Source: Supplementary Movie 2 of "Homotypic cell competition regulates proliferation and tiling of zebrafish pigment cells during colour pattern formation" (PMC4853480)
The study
The authors transplant a few labelled cells between zebrafish embryos at blastula stage, so that small groups of donor pigment cells develop in hosts that either have or lack their own pigment cells of that type. They follow the donor cells by live imaging to study interactions between cells of the same type.

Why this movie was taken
It shows donor xanthophores (yellow pigment cells) in a wild-type host, which has its own xanthophores; other movies show non-transplanted wild-type fish and donor cells in a mutant host lacking xanthophores. Green is Tg(pax7:GFP) in the transplanted wild-type xanthophores. The grey channel is not explained in the caption; it may show host cells, but this is unsure. Single view, confocal, drawn as a 3D volume in a box. Imaging began at 48 h post fertilization, one scan per 10 min. The caption gives 81 frames (to 61.5 h); this file has 69, and its clock runs from 0 to 11 h 20 min. Scale bar 30 µm.

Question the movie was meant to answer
What do transplanted xanthophores do over this period in a wild-type host, in shape, position and number?

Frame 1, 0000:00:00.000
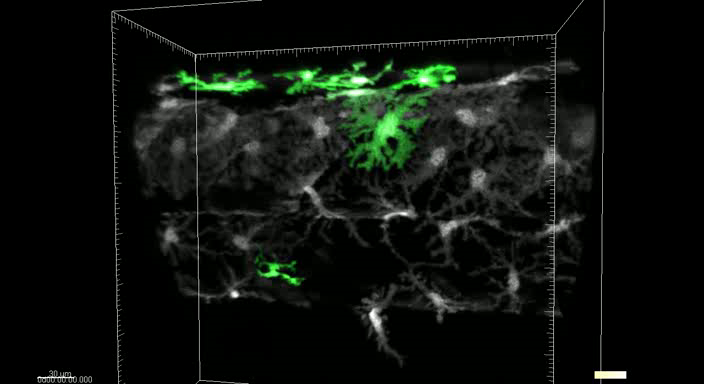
This is the trunk of a 48 h zebrafish embryo, where xanthophores derived from the neural crest have spread beneath the epidermis to form the larva's yellow coat. In other work, xanthophore precursors leave the crest expressing Pax7, migrate largely along the dorsolateral path over the somites, and depend on Csf1r signalling. They then extend branched protrusions that fill the available skin and touch neighbours of the same type. The experiment asks how a few donor xanthophores behave when the host supplies its own: whether they spread, move, divide or disappear.

The donor cells have already differentiated enough to express pax7:GFP and have settled in three places. Several, perhaps four, form a row along what is probably the dorsal margin, seen edge-on and therefore looking flattened. One lies on the upper flank with its broad, frilled arbor fully spread, while a much smaller, sparsely branched cell sits alone on the lower flank.

Around them, stellate cells in the unexplained channel send long processes across the flank, and their shape and spacing suggest host xanthophores, though that is a guess. If so, the large donor cell is already hemmed in by host neighbours, with their arbors meeting near its edges. A single frame cannot show whether these borders are stable.

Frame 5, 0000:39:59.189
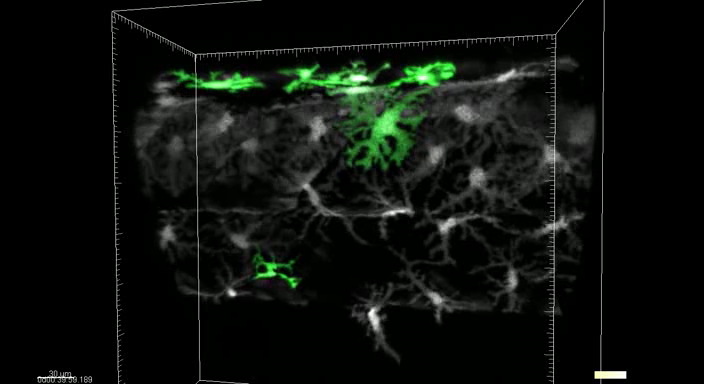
The donor xanthophores are holding their ground while remodelling their edges. Over 40 minutes each cell body stays in place and none divides or disappears, so the dorsal row, the flank cell and the lone ventral cell all persist. The flank cell's arbor covers about the same area, but the gaps in its lower part open and change shape, leaving more distinct fingers. Local actin-driven extension and retraction probably causes this, reshaping the arbor without shifting its border. The small ventral cell also rearranges its short branches, yet it has not clearly expanded into the dark space beside it.

The surrounding cells are dynamic too. Near the midflank, a long, thin process that first joined a stellate cell to one below it parts within about ten minutes, leaving a short stub and a gap that persists. Retraction after contact is one possible explanation, as like-type pigment cells are known to repel one another, but loss of adhesion or simple process turnover would look the same.

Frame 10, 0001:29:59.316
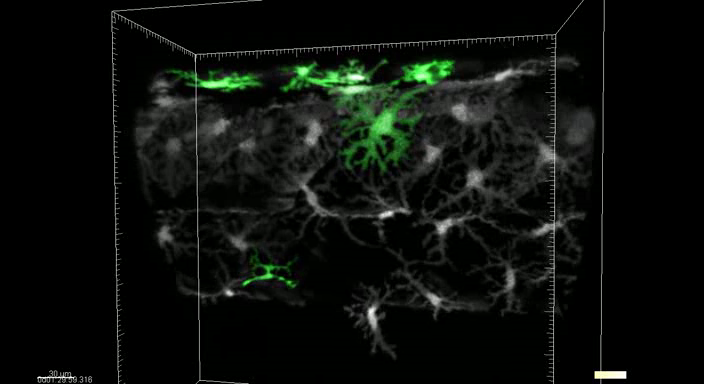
The lone ventral donor xanthophore is reorganising its arbor rather than enlarging it. Over these 50 minutes it gradually extends a thin process along the lower flank toward a small, probably host, cell, while the looped branches near its body thin out and simplify. The new process now occupies part of the path where that neighbour's faint process ran, so the two probably meet or overlap, and no recoil is visible yet. Why it grows there rather than into the emptier skin on its other side is unclear; following a neighbour's process or a local adhesive track is possible.

Among the probable host cells, a different partner replaces the link that parted at the start. Another midflank cell lengthens a slender process toward the same lower cell, and the two processes meet as a thin, continuous line by about 1 h 20 min. Losing one link did not stop that cell from accepting another, so these contacts are probably exploratory.

The flank donor keeps its place, but its lower sheet divides further into slender fingers separated by wider gaps, which suggests retraction between branches while their tips hold or advance slightly. Its body shifts only as far as the surrounding cells do, which points to tissue growth or drift, not migration. No donor cell divides or disappears.

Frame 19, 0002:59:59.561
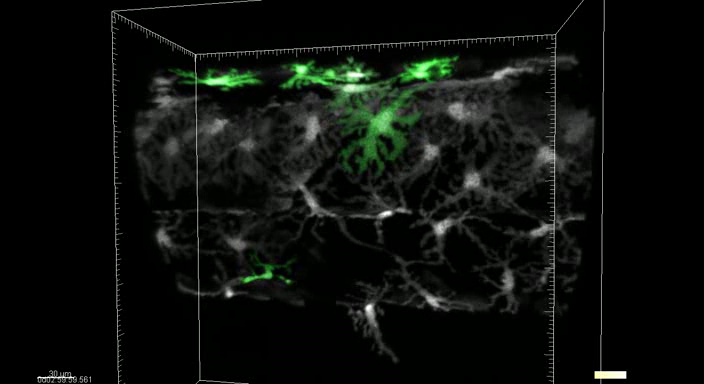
The flank donor xanthophore keeps rebuilding its arbor inside a fixed territory. The slender fingers on its lower side broaden and partly rejoin, most clearly on the side facing the nearest bright stellate cell, where a curved lobe now borders a large rounded gap. The earlier splitting into fingers was therefore at least partly reversible, not a steady withdrawal. Branches probably extend sideways and retract in turn while the neighbours, if they are host xanthophores, limit outward growth. The images cannot distinguish such restraint from a cell that has simply reached its full size.

In the dorsal row, one donor cell withdraws a thin upright process: still long at first, it shortens and is gone within about 40 minutes, as expected of an exploratory protrusion that was not stabilised.

The lone ventral donor stays in place but becomes more compact, its loops collapsing toward the body and one lower arm thinning. Its process toward the small neighbour makes no further advance. No donor divides, migrates or disappears.

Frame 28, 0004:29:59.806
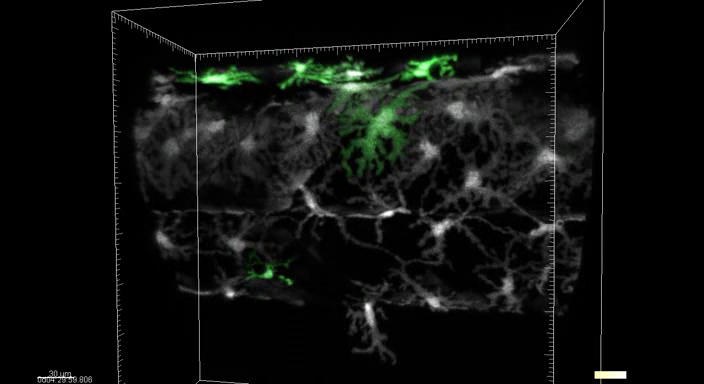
The lone ventral donor xanthophore is exchanging one branch for others, so it still gains no clear territory. Its thick arm toward the small, probably host, neighbour persists for over half an hour, then shortens and is largely gone by the end. Meanwhile the thin branches above the body open into a wider loop, partly reversing the earlier collapse. The withdrawal fits repulsion between like cells, but it comes hours after the arm approached its neighbour, so ordinary turnover of an unstabilised branch is as likely.

The flank donor again splits its lower lobes into fingers while its outer border stays nearly fixed, another cycle of internal remodelling. In the dorsal row, one donor's branches curve around a newly opened gap.

At the lower margin, a cell of the unexplained channel turns a nearly unbranched process into a forked one, exploring space without visible neighbours. Donor number and body positions remain unchanged.

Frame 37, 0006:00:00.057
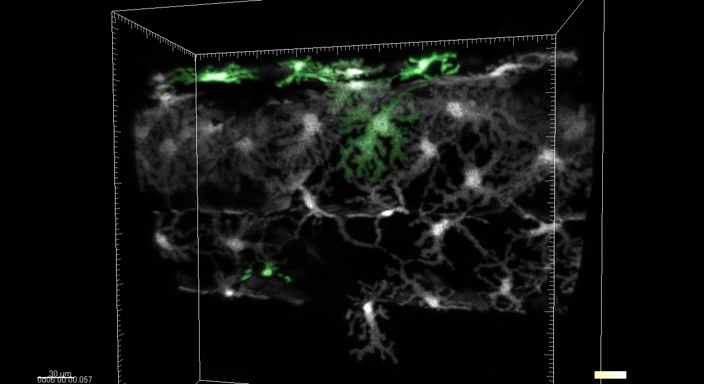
The lone ventral donor xanthophore trades branches again, still without gaining lasting territory. The wide loop above its body withdraws, while within half an hour an arm regrows on the side facing its small, probably host, neighbour and lasts for the rest of the interval, its base thinning at the end. Renewed growth toward that cell weakens my earlier suggestion that contact repulsion drove the previous arm's withdrawal; repeated probing by unstable protrusions fits better.

The flank donor fills its lower arbor with more closely spaced branches, and its tips edge a few micrometres toward the midflank. This adds to a slow advance: the lower border now lies roughly 8 µm nearer the horizontal midflank line than at the start, while the body keeps its distance from it. The arbor is therefore lengthening into the space below, and the restraint on its border is not absolute.

The probable host cells also make a contact. The midflank stub left when a link parted early on lengthens and reaches a neighbouring cell's long process at about 5 h 50 min, closing a loop. At the lower margin, the unlabelled forked cell becomes bushier where open space remains. No donor divides, disappears or clearly migrates.

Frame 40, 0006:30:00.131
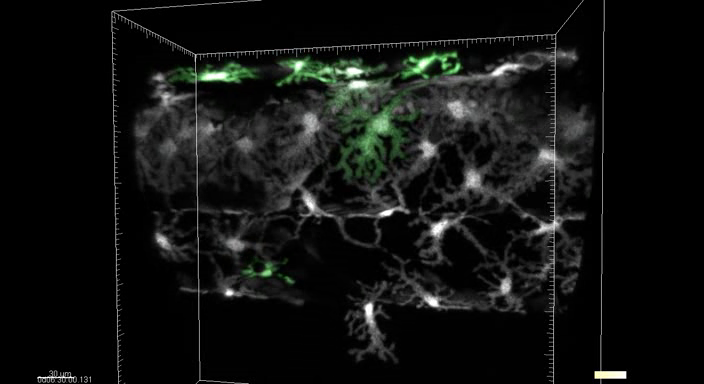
The donor xanthophores remain in a steady state in which branches turn over but cells neither move nor change in number. The lone ventral donor shows this most clearly: within half an hour, the arm facing its small, probably host, neighbour loses its distinct outline, while branches on that side and above the body grow back and curve around a small gap. The arm on the opposite side persists. The repeated looping probably reflects branches of one cell meeting or crossing, though the projection cannot show whether they join.

The flank donor's lower fingers separate slightly again, with the slits between them becoming clearer, yet its tips keep their recent advance and its body stays in place. Its neighbours also hold their positions. This stability fits mutual confinement if they are host xanthophores, but a cell already at full size would look the same.

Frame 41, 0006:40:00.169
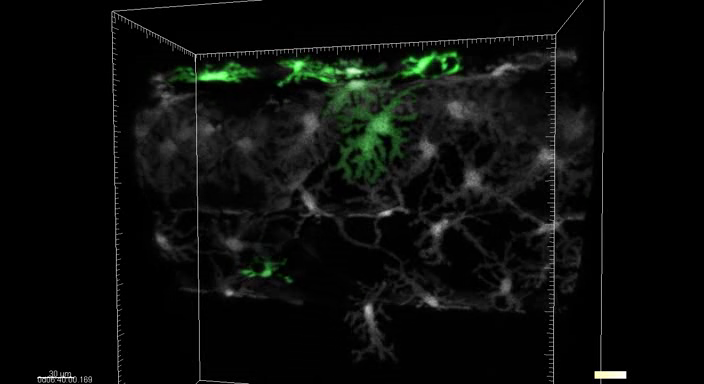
The donor xanthophores hold their shape, position and number over these ten minutes. The flank cell keeps the same lower fingers and slits, and the lone ventral cell keeps its small loop and short arms, with changes no larger than normal branch flicker. The unexplained channel dims by roughly 40% in all cells at once while GFP looks brighter, which points to an acquisition or display change, so neither cell loss nor altered pax7 expression should be read from it.

The switch does reveal something about the cells. The flank donor's own body and arbor dim in the unexplained channel by about as much as the surrounding cells do, while its GFP rises, so that signal in the donor is not simply GFP leaking across. Donors therefore seem to carry the same label as their neighbours. A label shared with known xanthophores makes it more likely that the surrounding stellate cells are host xanthophores, though the marker itself remains unknown.

GFP is now easier to see in the fan of fine branches above the flank donor, and around the bright body where the flank meets the dorsal row. My earlier notes treated the flank donor as alone there, but this is probably a second, dimmer donor. If so, part of the flank cell's border faces another donor, not a host cell.

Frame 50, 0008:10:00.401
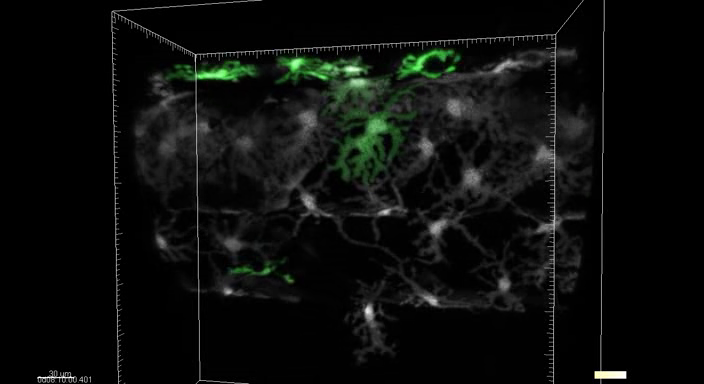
The lone ventral donor xanthophore redistributes its branches along one axis. Its compact arbor persists at first, then over roughly the last half hour the loop above its body collapses while the arm facing its probable host neighbours lengthens by several micrometres. It ends as a thin strand along the lower flank, with its other arm still in place. The body is now hard to distinguish from the arms, so this could be redistribution of cytoplasm along a local track, but sustained migration is not visible. Reaching toward neighbours again argues against simple lasting repulsion.

The flank donor keeps its territory: short fingers on one side reorganise into a smoother curved branch around an elongated gap, and the lower slits widen late. In the dorsal row, the ring-shaped donor loses the branch that divided its opening, so two gaps merge into one. Probably local protrusion and retraction drive both changes. No donor divides or disappears, and host competition remains untested by this stability alone.

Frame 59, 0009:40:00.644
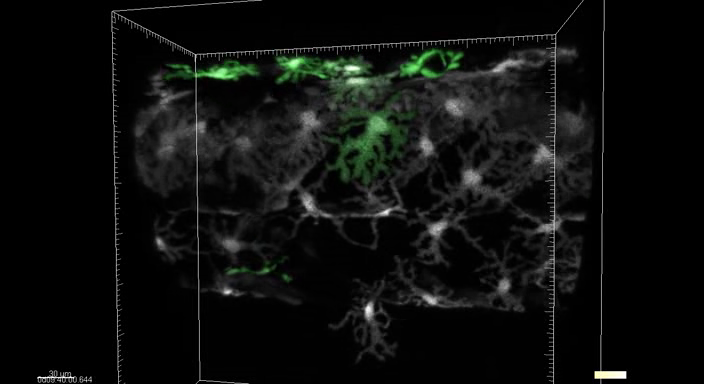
The flank donor xanthophore cycles its branches while slowly lengthening downward. The smooth outer curve beside its body breaks into a frilled edge, its lower fingers thicken, and a short pointed process appears on the opposite side, toward a probable host neighbour. Its lower tips now lie about 14 µm nearer the horizontal midflank line than at the start, although the body has kept its distance from that line, so growth of the lower arbor, not migration, explains the gain. In the dorsal row, the ring-shaped donor regrows a thin branch that closes off its main opening as a round hole.

The sharpest change is outside the donors. The long process linking a midflank cell to one below, which formed in the second hour, parts within the last 20 minutes after about eight hours. The upper part remains as a loop with a neighbouring process, while the lower cell keeps short, branched tips. Retraction, weakened adhesion or tension could explain this; repulsion is not shown, and so long a contact argues against prompt repulsion. The unlabelled cell at the lower margin extends a new side branch into open space.

The lone ventral donor's strand thins and reaches a few micrometres further toward its probable host neighbours. No donor divides, disappears or clearly migrates.

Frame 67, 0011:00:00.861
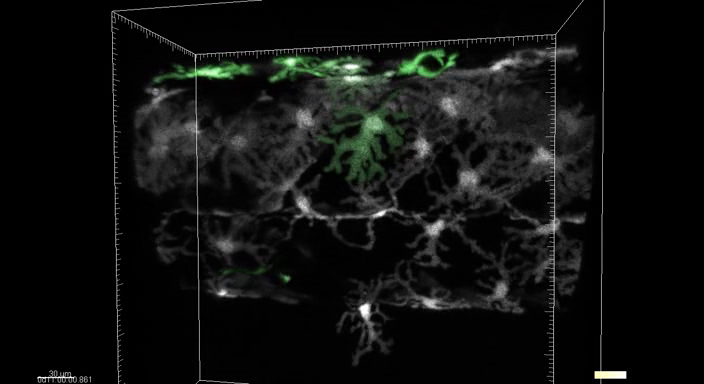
The lone ventral donor xanthophore is losing its arbor. Its thin strand fades over the first hour, its side branches shrink, and within the last 20-30 minutes GFP concentrates in a small, bright, rounded spot facing the emptier skin. This spot sits at the far end of its old lower arm, separated from the strand by a dark gap, so it is probably a swollen arm tip or a fragment, not the body rounding up. All donors dim over this period, so bleaching contributes, but the flank donor loses about 30% of its GFP and the lone cell about half. Its strand also weakens in the unexplained channel while the surrounding cells do not, so real thinning or movement out of the imaged depth is likely. Loss is now outpacing regrowth.

The flank donor's branches become slimmer and better separated, with a process extending on one side, and its lower tips draw back by about 5 µm, giving up part of their earlier advance. The dorsal ring-shaped donor keeps its rounded opening while its outer branches shorten.

Among the probable host cells, a midflank cell extends a process that meets its neighbour's by about 10 h 20 min, so contacts still form as well as part. At the lower margin, the unlabelled cell's body becomes brighter and more compact as its longest side branch withdraws. No division is visible.

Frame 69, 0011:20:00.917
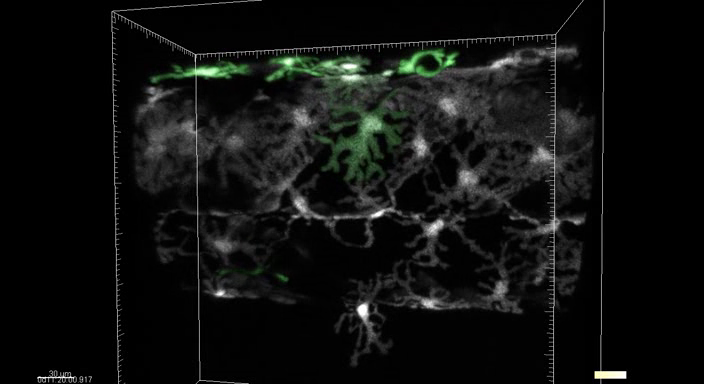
The lone ventral donor xanthophore survives to the end of the recording only as a thin, reduced remnant. Over these 20 minutes its rounded GFP spot draws out into a short, tapered end, while the strand stays faint and a dark gap still separates the two. Reshaping of the spot argues against a static clump of debris, but it does not show whether the spot is still joined to the cell, so a thin living process and an early fragment both remain possible. Its branches have not regrown.

The flank donor and the dorsal row keep their arbors with only minor changes at branch tips. The flank donor's slight shift is shared by its neighbours, so it is tissue drift, not migration.

Over 11 h 20 min, then, these donors show no visible division, clear migration or definite loss. Their branches turn over around stationary bodies, and the flank donor's lower border advanced by roughly 14 µm before giving part of that back, so its territory is flexible, not fixed. If the surrounding cells are host xanthophores, confinement by like neighbours is a plausible cause of the overall stability, but only comparison with the xanthophore-free host could separate it from an intrinsic limit on growth.

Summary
Xanthophores cover the larval skin by extending branched arbors, and in other work interactions between like cells regulate this coverage (PMC5155543). From the start, donors occupied the dorsal margin, upper flank and lower flank. Through 11 h 20 min, they mainly remodelled branches around stationary bodies, probably through local actin-driven protrusion and retraction.

The main flank donor split its lower arbor into fingers by 40 min, partly rejoined them by 3 h, and kept cycling. Its lower border crept about 14 µm toward the midflank by 9 h 40 min, then drew back about 5 µm; its small body shift matched tissue drift. The dorsal donors persisted. In one, an opening that appeared by 4 h 30 min widened, merged with a side gap at 8 h 10 min and stayed rounded to the end.

The lower-flank donor exchanged arms until about 6 h 30 min, became a strand by 8 h 10 min, and ended thin and reduced. Probable host cells repeatedly broke and formed contacts while mostly keeping their positions.

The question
These donors mostly stay in place and reshape their branches, with no visible division, clear migration or definite disappearance. The 0, 2 h 59 min, 6 h 30 min and 8 h 10 min frames show this stability. The 11 h 20 min frame shows the same groups, with the lower-flank donor much reduced.

The movie answers the question partly. Shape and position are clear for the main flank donor, but exact number is not, because the dorsal cells overlap edge-on and a dimmer second flank donor is probable. The file also ends early. The surrounding cells are probably host xanthophores: they resemble those of the companion wild-type movie, and the donors carry the same unexplained label. In the companion movie of a host lacking xanthophores, four clear donors become eight by division. That contrast fits host cells restraining donor division, but one field of each cannot prove it.

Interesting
1. The lower-flank donor dwindles beside seemingly empty skin, while the larger donors persist. Poor local support, competition, early decline or movement out of depth could explain this. All donors dim, so bleaching contributes, but this cell loses more in both channels. In other work, csf1a mutants lack ventral xanthophores (PMC10997200), so local Csf1 is a candidate. Longer imaging with membrane and death markers, plus local Csf1 manipulation, would test it.

2. The dorsal donor's opening persists and becomes rounder. Its branches might surround another cell, perhaps a melanophore, since dark cells line the dorsal margin in the companion mutant-host movie; self-avoidance might also keep a gap open. The opening is clear, either explanation weakly supported. Multicolour membrane imaging in cross-section, with transmitted light, would distinguish them.

3. Probable host cells form denser arbors on the upper flank but long, sparse processes below. There, one link parts within the first 10 min, a replacement forms by 1 h 20 min and lasts about eight hours, and a new contact follows near 10 h 20 min. Local cell density, substrate or maturity could set these forms. The regional difference is clear and recurs in the companion wild-type movie; its cause is a guess. Local ablation and transplantation between regions, with identity markers, could test it.

